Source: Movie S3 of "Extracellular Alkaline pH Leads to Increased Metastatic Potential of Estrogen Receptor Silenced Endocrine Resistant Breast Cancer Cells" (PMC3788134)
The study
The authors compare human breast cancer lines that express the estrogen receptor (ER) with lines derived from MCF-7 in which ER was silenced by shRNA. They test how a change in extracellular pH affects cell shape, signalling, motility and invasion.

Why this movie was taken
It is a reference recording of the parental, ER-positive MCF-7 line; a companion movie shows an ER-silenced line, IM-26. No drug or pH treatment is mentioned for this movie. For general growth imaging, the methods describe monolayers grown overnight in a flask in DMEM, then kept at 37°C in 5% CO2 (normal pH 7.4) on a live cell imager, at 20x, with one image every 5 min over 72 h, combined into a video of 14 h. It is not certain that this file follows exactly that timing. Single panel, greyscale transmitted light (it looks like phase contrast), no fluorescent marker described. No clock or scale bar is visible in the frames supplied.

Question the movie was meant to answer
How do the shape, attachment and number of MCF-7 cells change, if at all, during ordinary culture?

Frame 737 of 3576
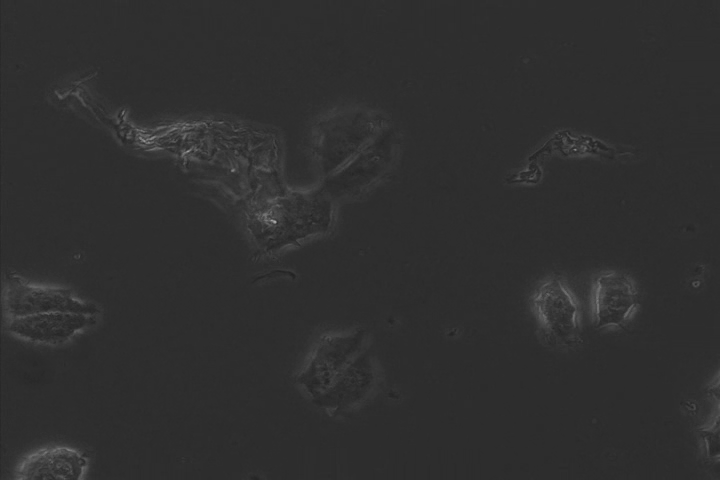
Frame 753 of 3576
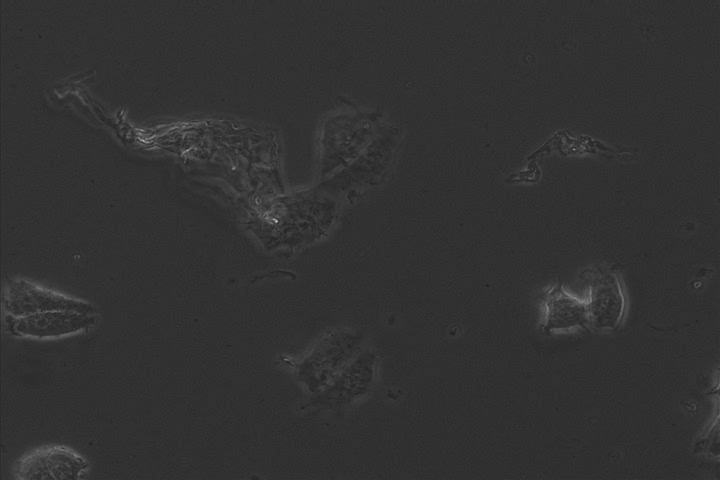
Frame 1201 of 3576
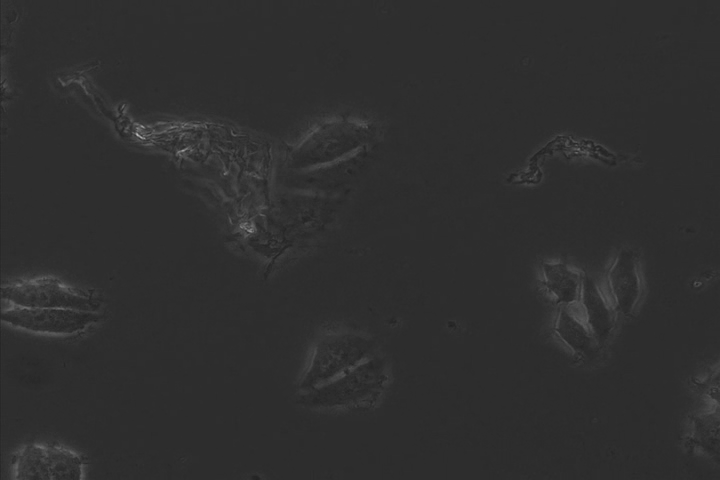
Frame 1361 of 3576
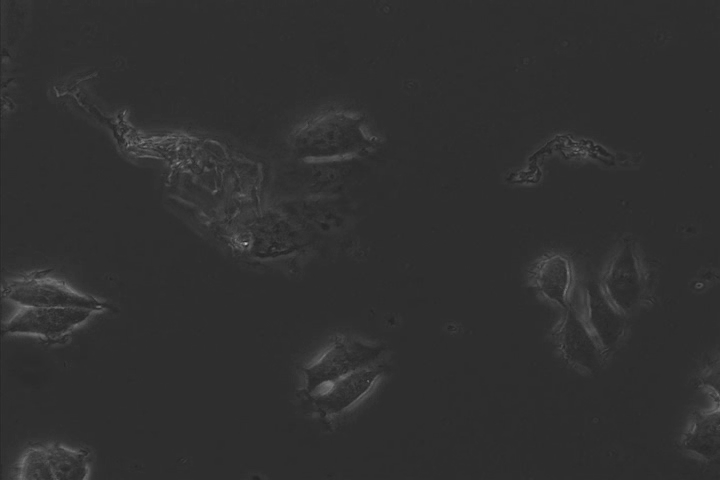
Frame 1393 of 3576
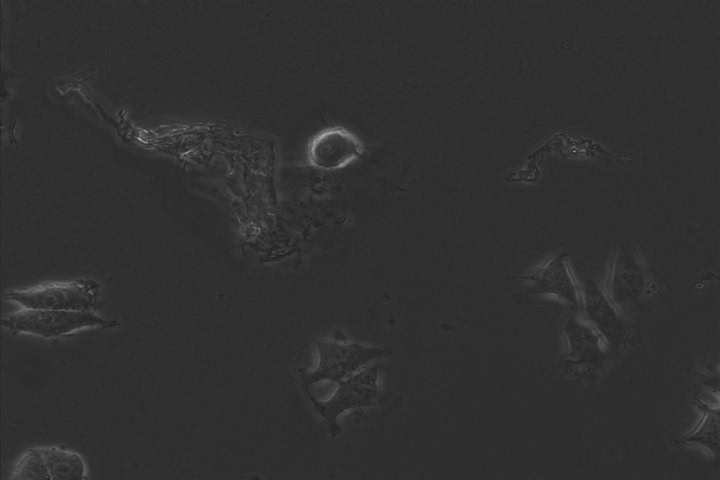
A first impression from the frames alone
Separated relatives come back into contact just before they round for mitosis, in two successive generations. Seen: the founding pair is fully apart at 737, touching at 753, and forms two touching spheres by 816. A generation later, three relatives lie apart at 2593-2601. They are regrouping by 2753 as the first rounds, and at 2855 two mitotic spheres touch while the third is close. Rounding alone retracts edges and should widen gaps, so convergence at this phase is unexpected. Inference: late-G2 contraction could reel cells together along thin residual tethers, or contacts could be stabilised before mitosis. Chance is a real alternative, because contacts also open and close in interphase and the sibling at 2593 rounds alone.

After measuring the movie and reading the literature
Cells touching before division: probably repeated chance contact
In one loose group of breast cancer cells, three of three neighbouring pairs touched again shortly before rounding up to divide, but the same pairs had already touched and parted 13 times, so the timing is most likely coincidence, although a weak real tendency cannot be ruled out.

The right-hand group in this recording of untreated MCF-7 cells is a loose colony. The first reader saw its members come together before rounding for mitosis in two generations, and suggested contraction along tethers or contact stabilisation.

The limit comes first. A fair test needs many loose pairs, scored blind; there is one colony, three overlapping pairs and one non-blind rater. The joint result leans against my reading: if timing were random, the chance of all three pairs having joined so recently is 0.07, or 0.02 if they must also be touching. These figures assume independence and use pairs chosen because they met, so they overstate the case.

The events are real: 3 of 3 pairs. The founding pair is apart at 739, touches from 745 and is two spheres by 805. The lower two daughters are apart at 2629-2653 and touch from 2659; one is round by 2695. The upper daughter meets the middle one at 2749, and both round at 2779-2785.

Sparse frames hid how often this happens earlier. The three pairs made 13 earlier contact gains, and a four-image window before the final one holds a gain with probability 0.52, 0.43 and 0.24. Approach over the last four or eight images was unremarkable (25th to 50th percentile). Two of twelve pair-window combinations were unusual, at 2% and 5%, and an unfair baseline gave 1-3%.

Two of two MCF-7 cells without a near neighbour rounded without approaching one. In the ER-silenced movie 0 of 6 tracked isolated cells gained a contact, nor did 0 of 6 further compaction episodes, but neighbours were mostly farther off. No persistent thread crosses the gaps, so the tether idea has no visible support; thinner tethers are untested.

Rounding then kept the contact in two pairs and lost it in one. The nearest opened paper shows that mitotic cells, MCF7 included, strengthen adhesion to neighbours (PMC10104879); another shows that matrix adhesions shrink in G2 (PMC6122981). Either could help hold a contact, but that is inference.

The source paper uses the movie only to show division. Figures 1-3, 8, 9 and S1 do not show this experiment.

I conclude that chance timing of repeated contacts is most likely (about 70%), with a weak pre-mitotic bias possible but not shown.

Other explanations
1. A pre-mitotic bias to gain or hold contact (about 25%). For: 3 of 3 pairs in contact when rounding began; joint chance 0.07 and 0.02; B/C 6-image and L/R 12-image approaches unusual; contacts look broad and compact at 763-775, 2671-2683 and 2749-2767 (not measured). Against: selected, overlapping pairs in one colony; no pair is convincing alone; the B/D contact is lost on rounding; final bouts are not longer than the longest earlier ones for B/C and B/D.

2. Thin residual tethers reel cells together (about 2%). For: fine protrusions meet at 703. Against: clear gaps at 685-691, 739 and 2629-2641 with no persistent thread. Tethers below resolution are untested.

3. Artefact of halo, focus or repeated frames (about 3%). Focus and brightness vary and frames repeat, but contacts and most gaps last several distinct images; the 739 gap is seen in a single distinct image.

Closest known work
PMC10104879 (opened) is nearest: mitotic HeLa, MDCK and MCF7 cells strengthen adhesion to neighbours faster and adhere less to matrix. Same: MCF-7, neighbours staying attached as spheres (2 of 3 pairs here). Differs: force measurements on arrested mitotic cells, not re-contact before rounding. What would be left as new is only the timing of re-contact, which is not established here.

PMC6122981 (opened): adhesion complexes shrink in G2, hours before mitosis (HeLa, U2OS). Same: loosening before rounding. Differs: matrix adhesion, not cell contact.

PMC7132200 (abstract only): E-cadherin falls during rounding in a Drosophila epithelium, the opposite direction.

No paper on separated relatives re-meeting before mitosis appeared in the searches.

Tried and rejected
The first four-cell track locked onto border debris; the second swapped or misplaced cells before about 2245, so those frames were dropped. The first L/R shift test (1-3%) was rejected as a fair null because it includes hours when the cells were joined. Contact rates that included the final gain were recomputed without it. Bright-disc detection missed many main-movie mitoses, so no mitosis rates were taken. In Movie S4, three of ten tracked candidates were left out (one not rounded, one against a large cell, one at the edge); in a check one crowded event could not be scored and one repeated a check. 'Already known' was considered and dropped: no opened paper reports this timing.

